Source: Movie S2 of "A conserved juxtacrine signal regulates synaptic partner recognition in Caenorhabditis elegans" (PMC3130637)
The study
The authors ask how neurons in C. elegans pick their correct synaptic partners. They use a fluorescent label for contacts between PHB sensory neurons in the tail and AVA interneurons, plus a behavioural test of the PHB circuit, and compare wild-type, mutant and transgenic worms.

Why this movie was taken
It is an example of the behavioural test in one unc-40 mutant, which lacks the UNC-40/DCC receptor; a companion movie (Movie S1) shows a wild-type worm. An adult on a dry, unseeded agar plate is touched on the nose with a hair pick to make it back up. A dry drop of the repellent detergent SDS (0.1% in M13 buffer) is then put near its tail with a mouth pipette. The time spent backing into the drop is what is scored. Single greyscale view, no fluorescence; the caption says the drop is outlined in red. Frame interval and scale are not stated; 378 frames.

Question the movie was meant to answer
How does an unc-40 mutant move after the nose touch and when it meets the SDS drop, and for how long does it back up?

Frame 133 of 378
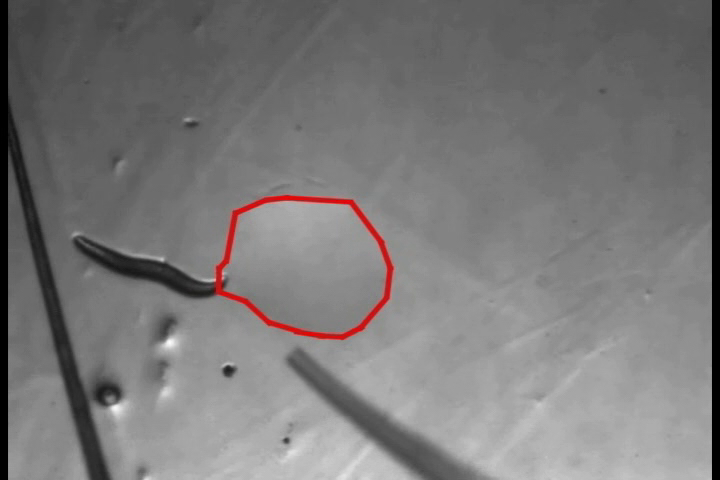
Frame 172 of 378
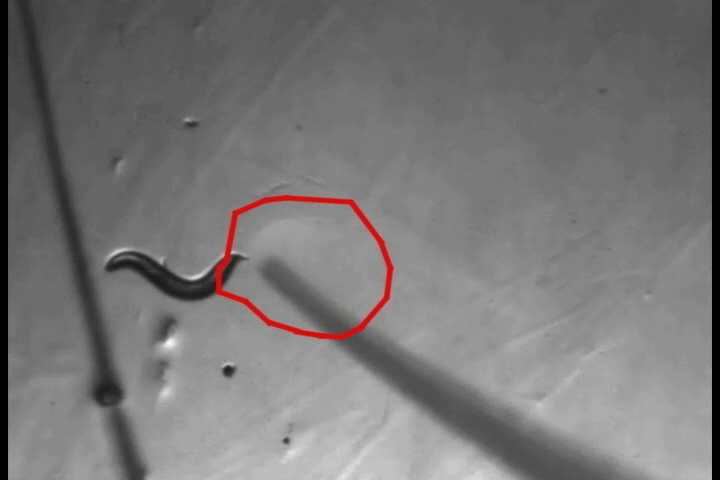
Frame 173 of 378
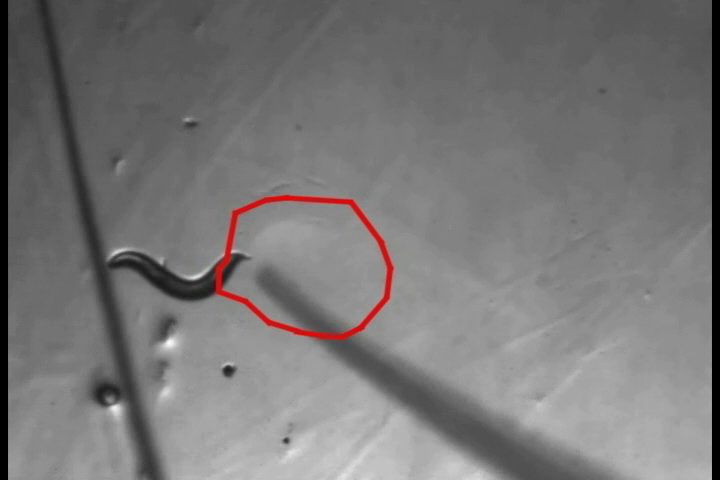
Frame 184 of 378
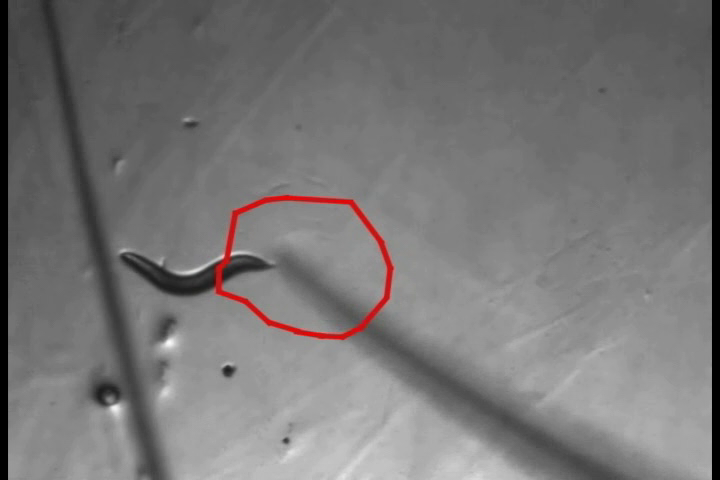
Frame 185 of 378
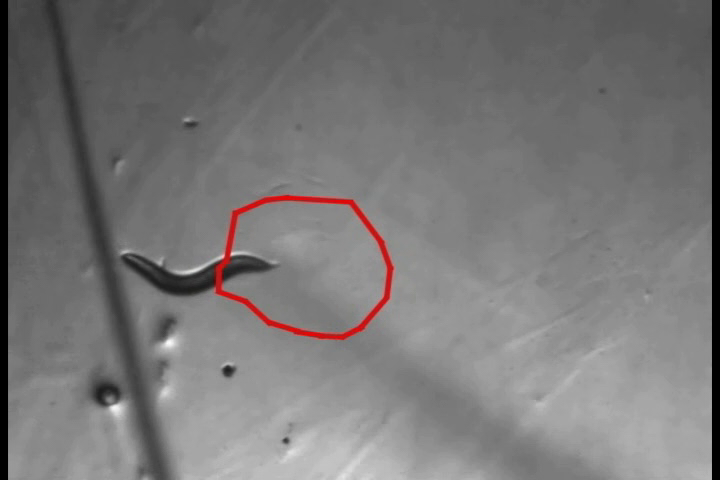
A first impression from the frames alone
Backing has a weak, nearly stalled phase on first entry, then a strong phase after the hair returns. Seen: from about 133 to 162 the tail creeps in and nearly stalls. From about 173 to 194 it moves several times faster, after the blurred hair comes back to the nose. Inference: the long retreat may be two events, a weak first reversal that was failing inside SDS and a second, renewed one. The stall could be a partial PHB brake that works without UNC-40 and is then overridden by touch or lost by adaptation. This matters because a scorer who ended the count at the stall would record a far shorter backing time than one who counted through it. Against a brake, the retreat was already slow before the tail crossed the outline.

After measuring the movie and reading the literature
Mutant worm pauses briefly, restarts before hair returns
One mutant worm nearly stopped as its tail entered a detergent drop and then backed on, restarting before the hair came back to its nose, but with one worm and no plain-buffer test the cause of the pause cannot be told.

No buffer-drop movie, second unc-40 movie or PHB-ablated worm is available, so the cause of this event cannot be tested. What follows is one pause in one worm.

The pause is real. Head swings mislead any measure that uses the nose, so I counted worm area leaving fixed lines. In 9 of 9 combinations of line and threshold, backing falls to 5-10 px2/frame at frames 128-150 and rises to 34-41 at 150-158, then 17-26 at 158-171 and 25-33 at 177-194. In px/frame the pause is about 0.3-0.5. The trunk holds its shape while the head swings, and the tail tip creeps across the outline. The first reader was right about a near-stall, though it ends at 150 rather than 162.

The main restart is not caused by the hair. At 150-158 the hair is still more than 40 px from the nose; it reaches contact distance only at 174-176, out of focus. A smaller rise and a burst of the tail do follow that approach. Similar tail bursts happen with no hair at 240-252 and 318-332, so touch is not required, but it is not excluded for that step.

My first draft said such stalls recur. The better measure does not support this: 226-240 shows no dip and the pre-drop crawl does not stop. Only a partial dip at 300-314 remains, twofold rather than three- to fivefold. The wild-type worm slows by about 40% before reaching SDS, recovers, and then stops within some ten frames of tail entry. Uneven backing is therefore seen in both worms, but neither other dip is as deep as the pause.

Three causes stay open. Uneven crawling is the simplest. Wet drag is credible, because the drop was liquid and drawn onto the tail before backing began, and a later paper relies on quick drying to prevent wicking. A residual brake fits the timing with tail entry, but the tail had already touched the liquid, and the worm never turned forward during the pause.

The paper shows only mean backing times, normalised to buffer. A scorer who ended the count at this pause would shorten this one trial; nothing here tells whether group means are affected. The useful next step is the first reader's: score unc-40 worms with buffer and SDS drops, fully absorbed, with a single touch.

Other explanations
1. Drag from a still-wet drop, about 30%. For: the drop is a liquid dome drawn to a point at the tail by frames 90-92; excess brightness 84 at frame 93, 45 at 133, about 35 at 149, 18 at 173, so the pause falls while liquid remains. Against: backing ran before the pause, and resumed at 150-158, with little change in brightness across the restart. No force was measured; search for precedent found nothing.

2. Residual UNC-40-independent sensory brake, then adaptation, about 17%. For: pause at tail entry, where the one wild-type worm also stops. Against: the tail already touched the liquid at about 90-108, before backing began near 110, so the outline is not first exposure; no turn to forward crawling; no buffer control.

3. Second touch restarts the reversal, about 8%. Against: the main renewal precedes the hair by some 20 frames. For: the smaller rise and tail burst after 174-176 coincide with the hair's shadow reaching the nose. The hair is out of focus then (edge score 7 against 15-16), so contact is not shown. The hair also has local minima of 38 and 41 px at 133 and 156, near the pause and restart; not contact, but noted.

4. Measurement artefact, about 5%. The stall holds in 9 of 9 area settings; exact speeds do not (total area falls about 10% at 145-165, a check, which can inflate 150-158).

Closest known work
PMC3130637 (opened): nearest; same assay, strain and movie, but reports only total backing time. What is left as new is a single pause within one trial.
PMC5942785 (passages opened): same SDS test in clr-1, scores time to stop; passages found do not describe pauses.
PMC5584987 (passages opened): tail dry-drop test; says the drop 'quickly dries, preventing wicking along the animal', so wet contact was a recognised confound.
PMC5307315 (passages opened): PHA/PHB calcium rises to SDS, so a residual signal is plausible; no reversal kinetics.
PMC8560089 (abstract only, not opened): bending within a crawling cycle is asymmetric in time; only loosely relevant.

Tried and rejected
Segmentation failures not used. Centroid speed: jump at ~155 as the tail beyond the outline is captured. Midline sliding and nose-to-gate length: contaminated by head swings, and their repeat stalls at 226-240 and 45-62 were contradicted by area flux, so the earlier claim that the pause recurs 'twice more' is withdrawn. Automatic tail-tip tracking failed, as its overlay shows; tail speeds come from eye readings. A check crashed and was redone.

